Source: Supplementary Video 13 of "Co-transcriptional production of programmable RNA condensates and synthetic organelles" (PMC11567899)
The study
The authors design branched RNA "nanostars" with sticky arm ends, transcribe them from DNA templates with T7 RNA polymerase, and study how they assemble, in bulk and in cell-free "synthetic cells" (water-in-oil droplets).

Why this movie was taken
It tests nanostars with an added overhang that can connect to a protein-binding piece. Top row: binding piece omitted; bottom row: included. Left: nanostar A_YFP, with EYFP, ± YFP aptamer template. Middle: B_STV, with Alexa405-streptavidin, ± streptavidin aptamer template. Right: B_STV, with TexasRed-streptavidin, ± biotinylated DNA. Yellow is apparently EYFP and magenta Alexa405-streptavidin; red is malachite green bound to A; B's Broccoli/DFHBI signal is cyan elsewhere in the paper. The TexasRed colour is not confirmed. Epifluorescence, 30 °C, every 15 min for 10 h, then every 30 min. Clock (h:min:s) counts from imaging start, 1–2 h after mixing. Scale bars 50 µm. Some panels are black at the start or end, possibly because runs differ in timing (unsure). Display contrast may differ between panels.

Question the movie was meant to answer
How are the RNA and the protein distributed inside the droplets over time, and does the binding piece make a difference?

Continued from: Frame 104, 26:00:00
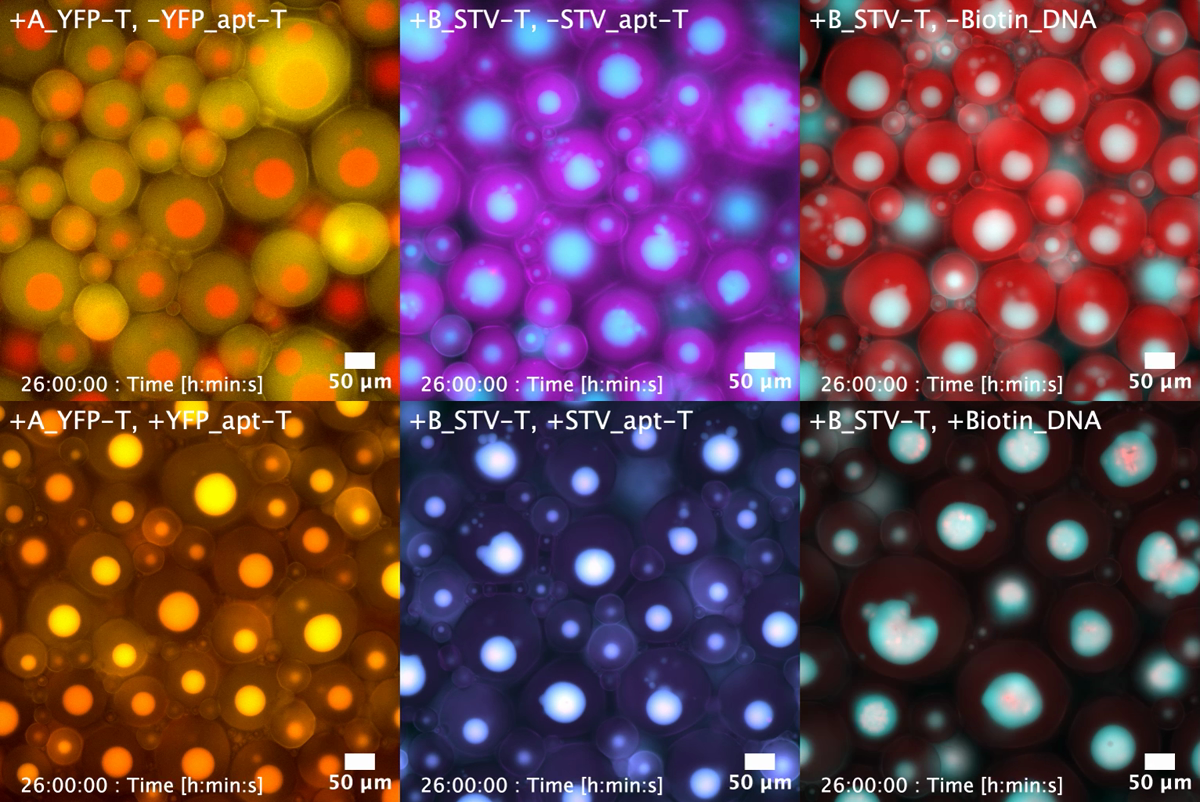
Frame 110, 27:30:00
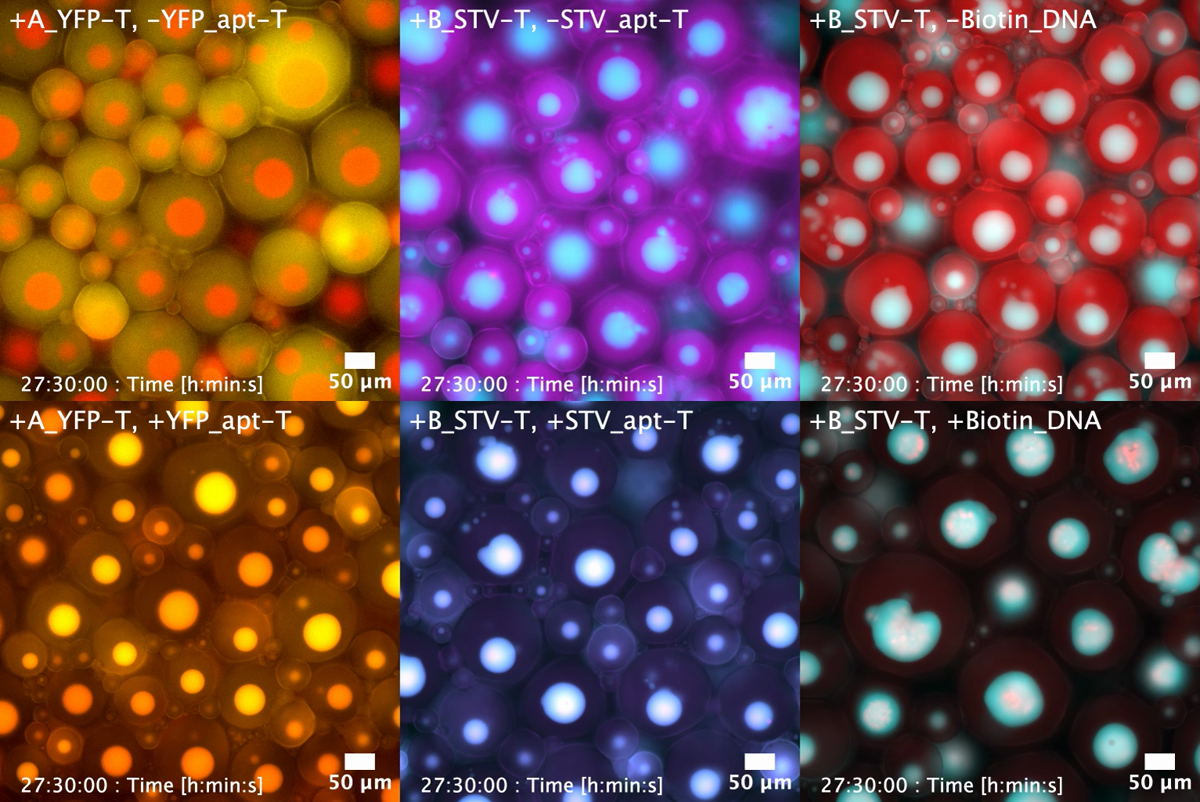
Surface tension probably continues to reshape B very slowly while everything else stays on the plateau. With biotinylated DNA, the largest streptavidin-bearing body shows a shallower, narrower cleft and a more compact outline by 27:30, although its core is still speckled and beads remain attached. In B with streptavidin aptamer, a side lobe on one of the larger bodies looks more merged into it, and a small shoulder on another is less distinct. These changes suit a viscous liquid whose arm pairs occasionally break and re-form, but droplets are still shifting slightly, so a body that turned or tilted could also seem to lose a notch. That makes this only modest support for flow, weaker than the bead merger seen earlier.

A hardly changes, being already near-spherical. Linked protein stays in the condensates and unlinked EYFP and streptavidin in the lumen, so this contrast persists beyond a day without visible leakage or late uptake.

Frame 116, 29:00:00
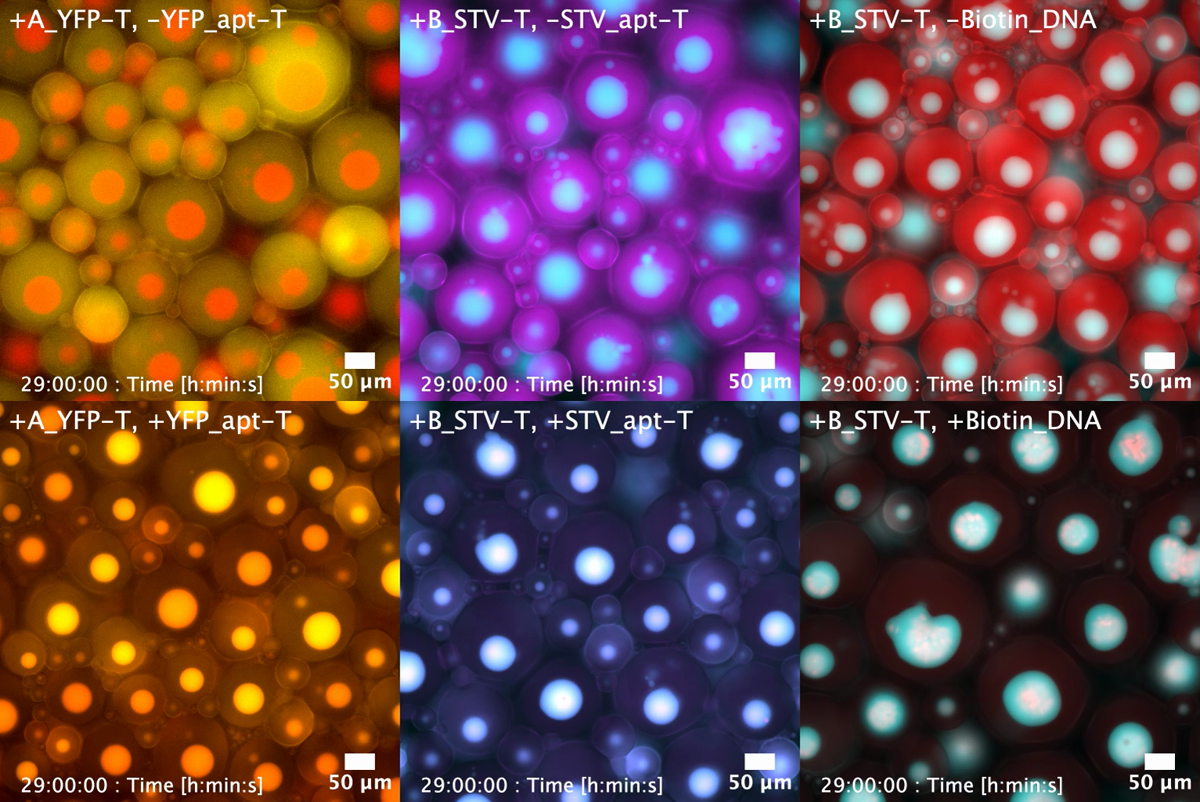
The RNA–protein system stays on its plateau, and the main event is mechanical. In B without streptavidin aptamer, the packed droplets shift together between 28:30 and 29:00 after an hour of near stillness, and small droplets change neighbours. Flow in the oil or release of a packing stress probably drives this. Each condensate rides along inside its droplet, streptavidin still fills the lumen, and no droplets visibly fuse.

After the shift, the largest body in that sample shows a clearly lobed rim with small beads around it, probably because it now sits nearer focus. This B body lacks the aptamer link yet remains rough after a day, so size alone can delay rounding, which weakens my case that streptavidin cross-links are what slow it.

With biotinylated DNA, droplets also drift and the largest body still has a distinct notch, so its apparent narrowing by 27:30 may partly have been tilt. Linked EYFP and streptavidin stay concentrated in their condensates.

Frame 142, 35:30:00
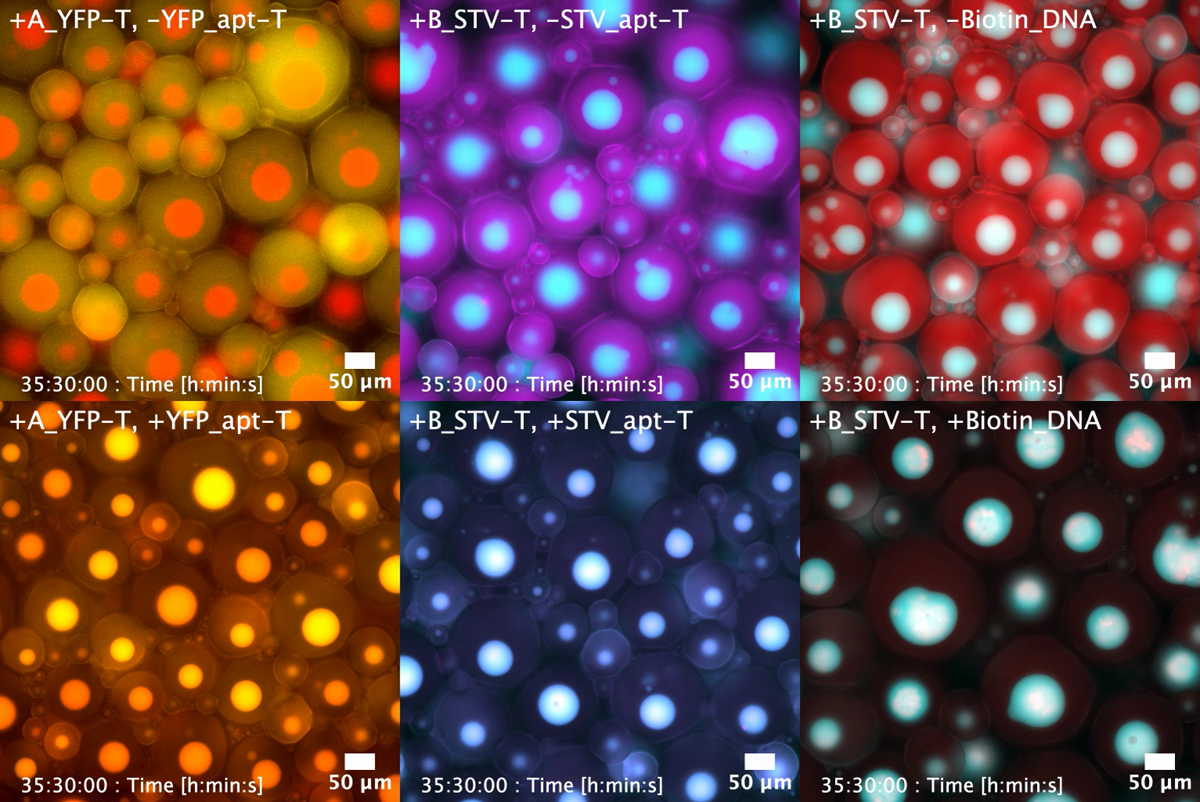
B is still flowing, and surface tension closes most of its remaining defects over these hours. With biotinylated DNA, a small protein-poor bead comes into view beside a large streptavidin-bearing body at about 30:00, touches it by 31:00–32:00, broadens into a shoulder by 34:30 and is nearly absorbed by 35:30. This merger too takes hours, fitting arm pairs that break and re-form slowly. The largest body's cleft closes step by step to a shallow dent, so my earlier worry about tilt now looks less likely to explain its narrowing.

B without streptavidin aptamer and B with it also lose lobes, although the largest unlinked body remains uneven. Both linked and unlinked B can therefore relax, with no clear sign of setting.

Streptavidin-rich cores look more even, but patches persist in several bodies beneath the protein-poor shell, so outlines relax faster than contents mix. A hardly changes, and unlinked EYFP and streptavidin still fill the lumen.

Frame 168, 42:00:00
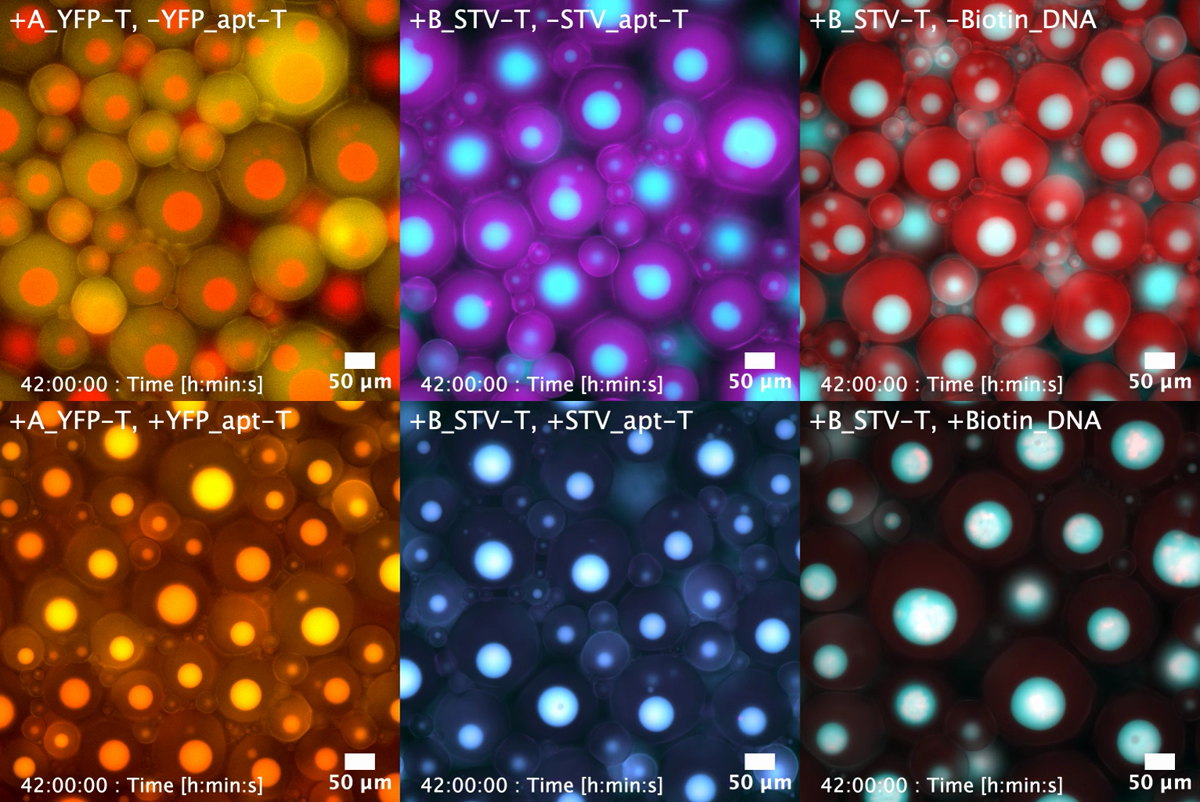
Surface tension is finishing the rounding of B, and the unlinked bodies now show the same slow flow as the linked ones. Without streptavidin aptamer, one body takes in a small bead that rests against its side at 35:30, becomes a broad lobe by about 38:30 and is a blunt shoulder by 42:00. In another droplet, faint satellites above the main body dwindle over the same hours, by merging or by moving out of focus. The largest unlinked body, still uneven in my last note, is now nearly round, so its size delayed relaxation without stopping it.

With biotinylated DNA, the merging bead is fully absorbed and the largest body's dent is almost gone. Because B also takes hours to merge without a linker, streptavidin cross-linking is not needed for the slowness. Nor is it likely to come from B's arms alone: in the paper's companion movie of B without the overhang (Supplementary Video 6), somewhat smaller bodies round within about an hour. The overhang or other parts of this mixture may slow it.

Speckled streptavidin cores persist beneath protein-poor rims. Alexa405-streptavidin has faded by about a quarter since 16:30 with and without aptamer, probably by bleaching, but linked protein stays in condensates.

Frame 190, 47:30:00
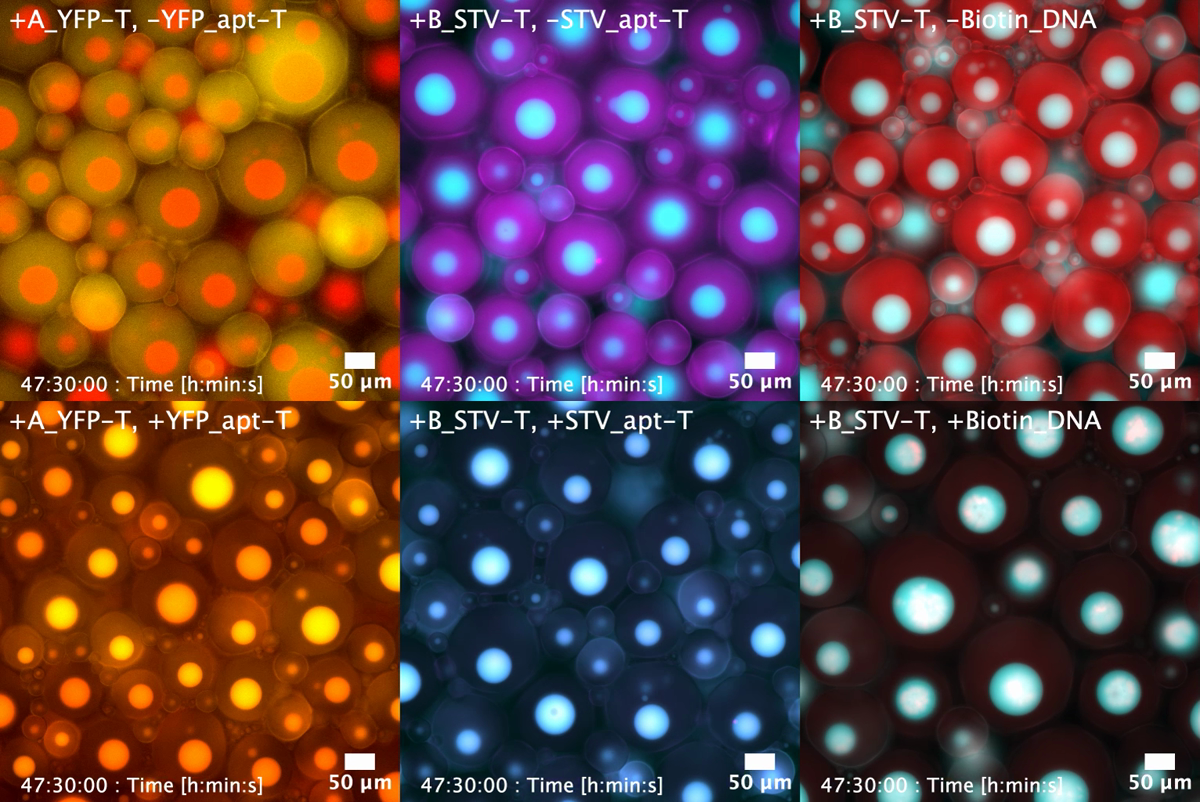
Bulk motion, not new assembly, dominates this interval. In B without streptavidin aptamer, the packed droplets sit still until 44:00, then slide roughly 180–240 µm as a shearing group by 44:30. They make smaller, uneven moves between 45:00 and 46:00 and nearly stop by 46:30. Flow in the oil or a released packing stress is the likely cause. Each condensate travels inside its droplet, and streptavidin still fills the lumen, so even this stronger disturbance neither breaks up the RNA nor drives protein into it. The largest unlinked body has left the field.

Surface tension still acts slowly: the shoulder left by the merging bead is blunter. In the droplet whose satellites seemed to dwindle, a bead now shows beside the main body, so not all had merged; some had probably lain out of focus.

With biotinylated DNA, the largest body is rounder and its streptavidin core looks more even, suggesting slow internal mixing, although smaller cores remain speckled. A stays unchanged, and linked protein remains in the condensates.

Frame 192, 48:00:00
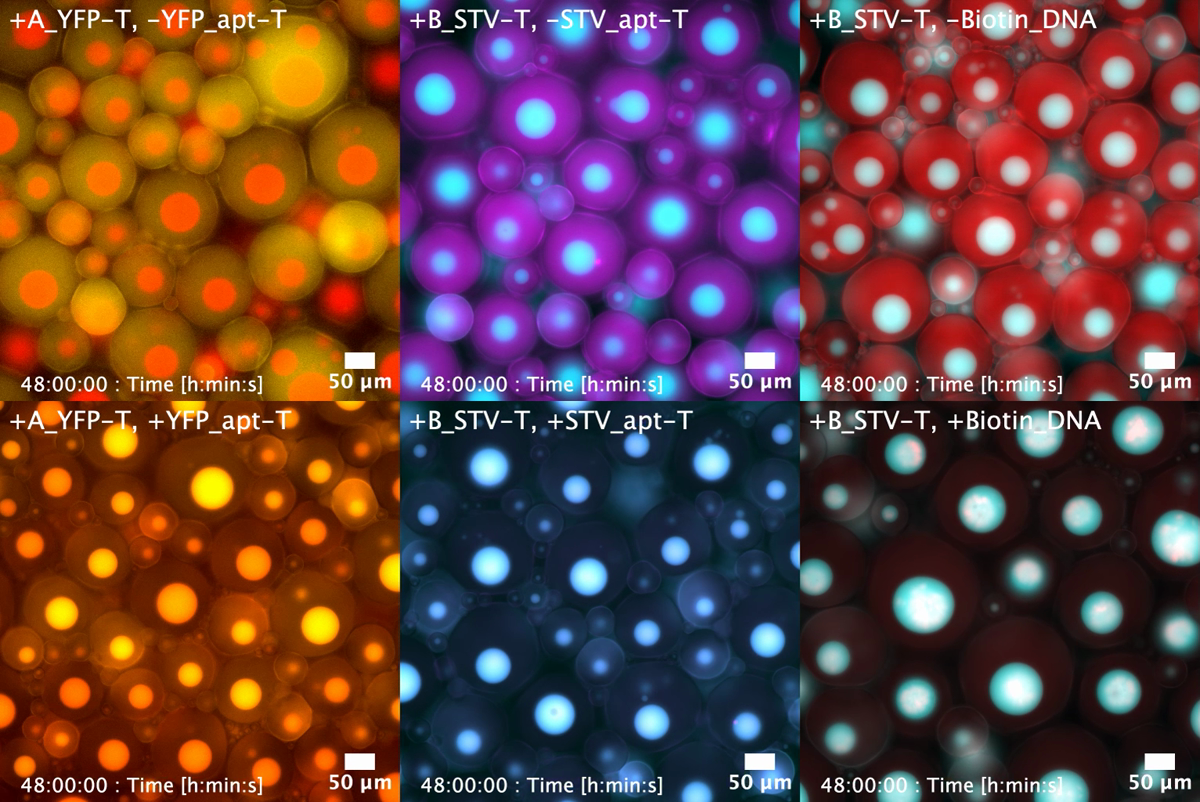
The RNA–protein system does not visibly change over this half hour. Condensates keep their size, shape and brightness, and the droplets hardly rearrange; A without YFP aptamer only moves as one rigid field, which is the sample's position under the microscope. The remaining shoulder on unlinked B persists, as do the speckled, streptavidin-rich cores in B with biotinylated DNA. Since B takes hours to relax, this stillness does not mean the material has set.

Two days in, linked EYFP and streptavidin remain concentrated in condensates, while the unlinked proteins still fill the lumen around the RNA. Such lasting separation suggests that partitioning depends on the binding piece rather than on waiting time. In one droplet without biotinylated DNA, two small B condensates still appear beside a larger one; if they share that lumen, RNA exchange through solution is probably too slow to merge them, and coarsening depends mostly on contact.

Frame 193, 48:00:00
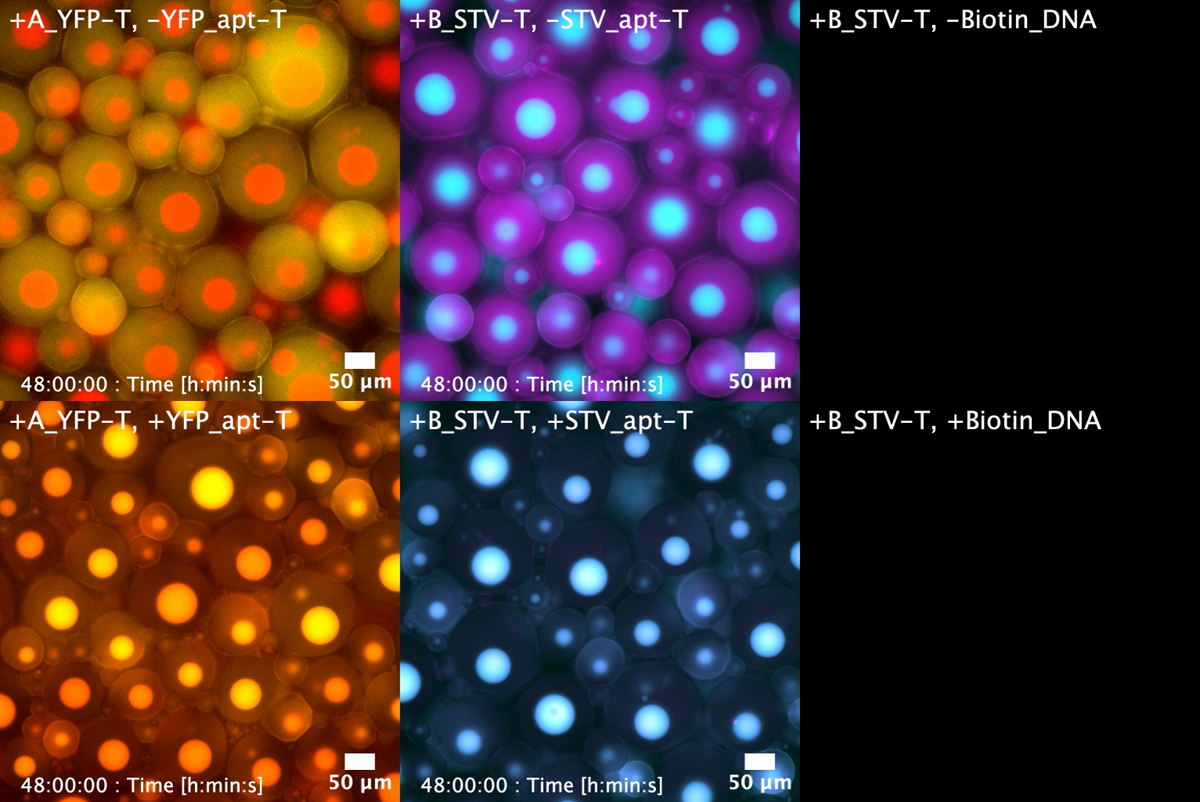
The A samples and the B samples with Alexa405-streptavidin show the same moment again, with the clock still at 48:00, so nothing here bears on growth, flow or exchange.

The TexasRed-streptavidin samples go wholly dark along with their clock and scale bar, which means their recordings ended, not that condensates dissolved or protein was lost. Their last view showed streptavidin still concentrated in B with biotinylated DNA and filling the lumen without it.

In the samples still visible, EYFP and Alexa405-streptavidin remain with their condensates when the aptamer is made and stay largely in the lumen when it is not. The nanostars therefore build condensates without the binding pieces, which mainly decide whether protein joins them. The persistent near-spheres fit liquid-like relaxation, but these images alone cannot tell whether linked protein still exchanges with the lumen.

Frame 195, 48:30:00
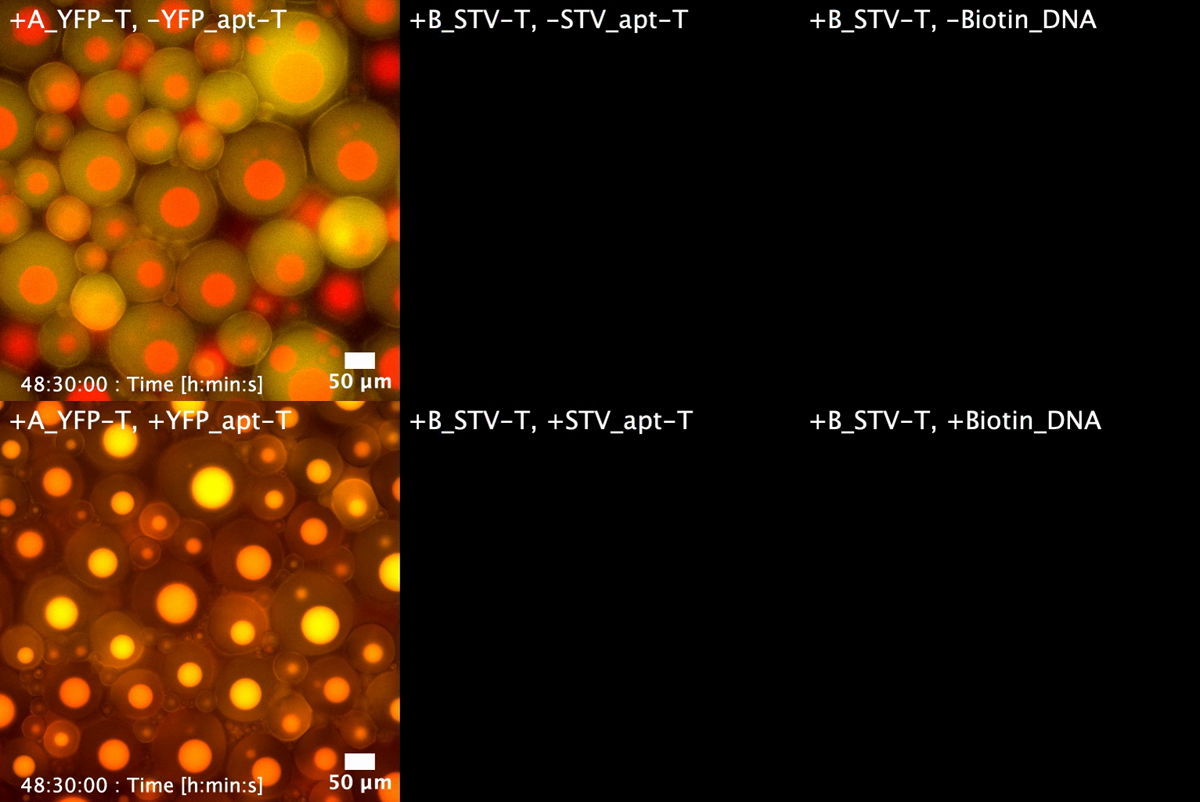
The A condensates show no clear change in size or position within their droplets as the clock moves to 48:30, and the contrast between samples holds. With YFP aptamer, EYFP and malachite green stay together in near-spherical bodies. Without it, EYFP still fills the lumen around malachite green condensates. EYFP and malachite green keep the same strength in both samples, so there is no sign of new protein uptake or RNA loss.

Both B samples with Alexa405-streptavidin also look unchanged at 48:30, then go dark with their clocks and scale bars. Their recordings ended; the condensates did not dissolve. In their last view, streptavidin is concentrated in B when the aptamer is made and mostly in the lumen when it is not, and the shoulder on one unlinked B body persists. That body was therefore still short of a sphere after two days, as expected for very slow flow, though partial setting is not excluded.

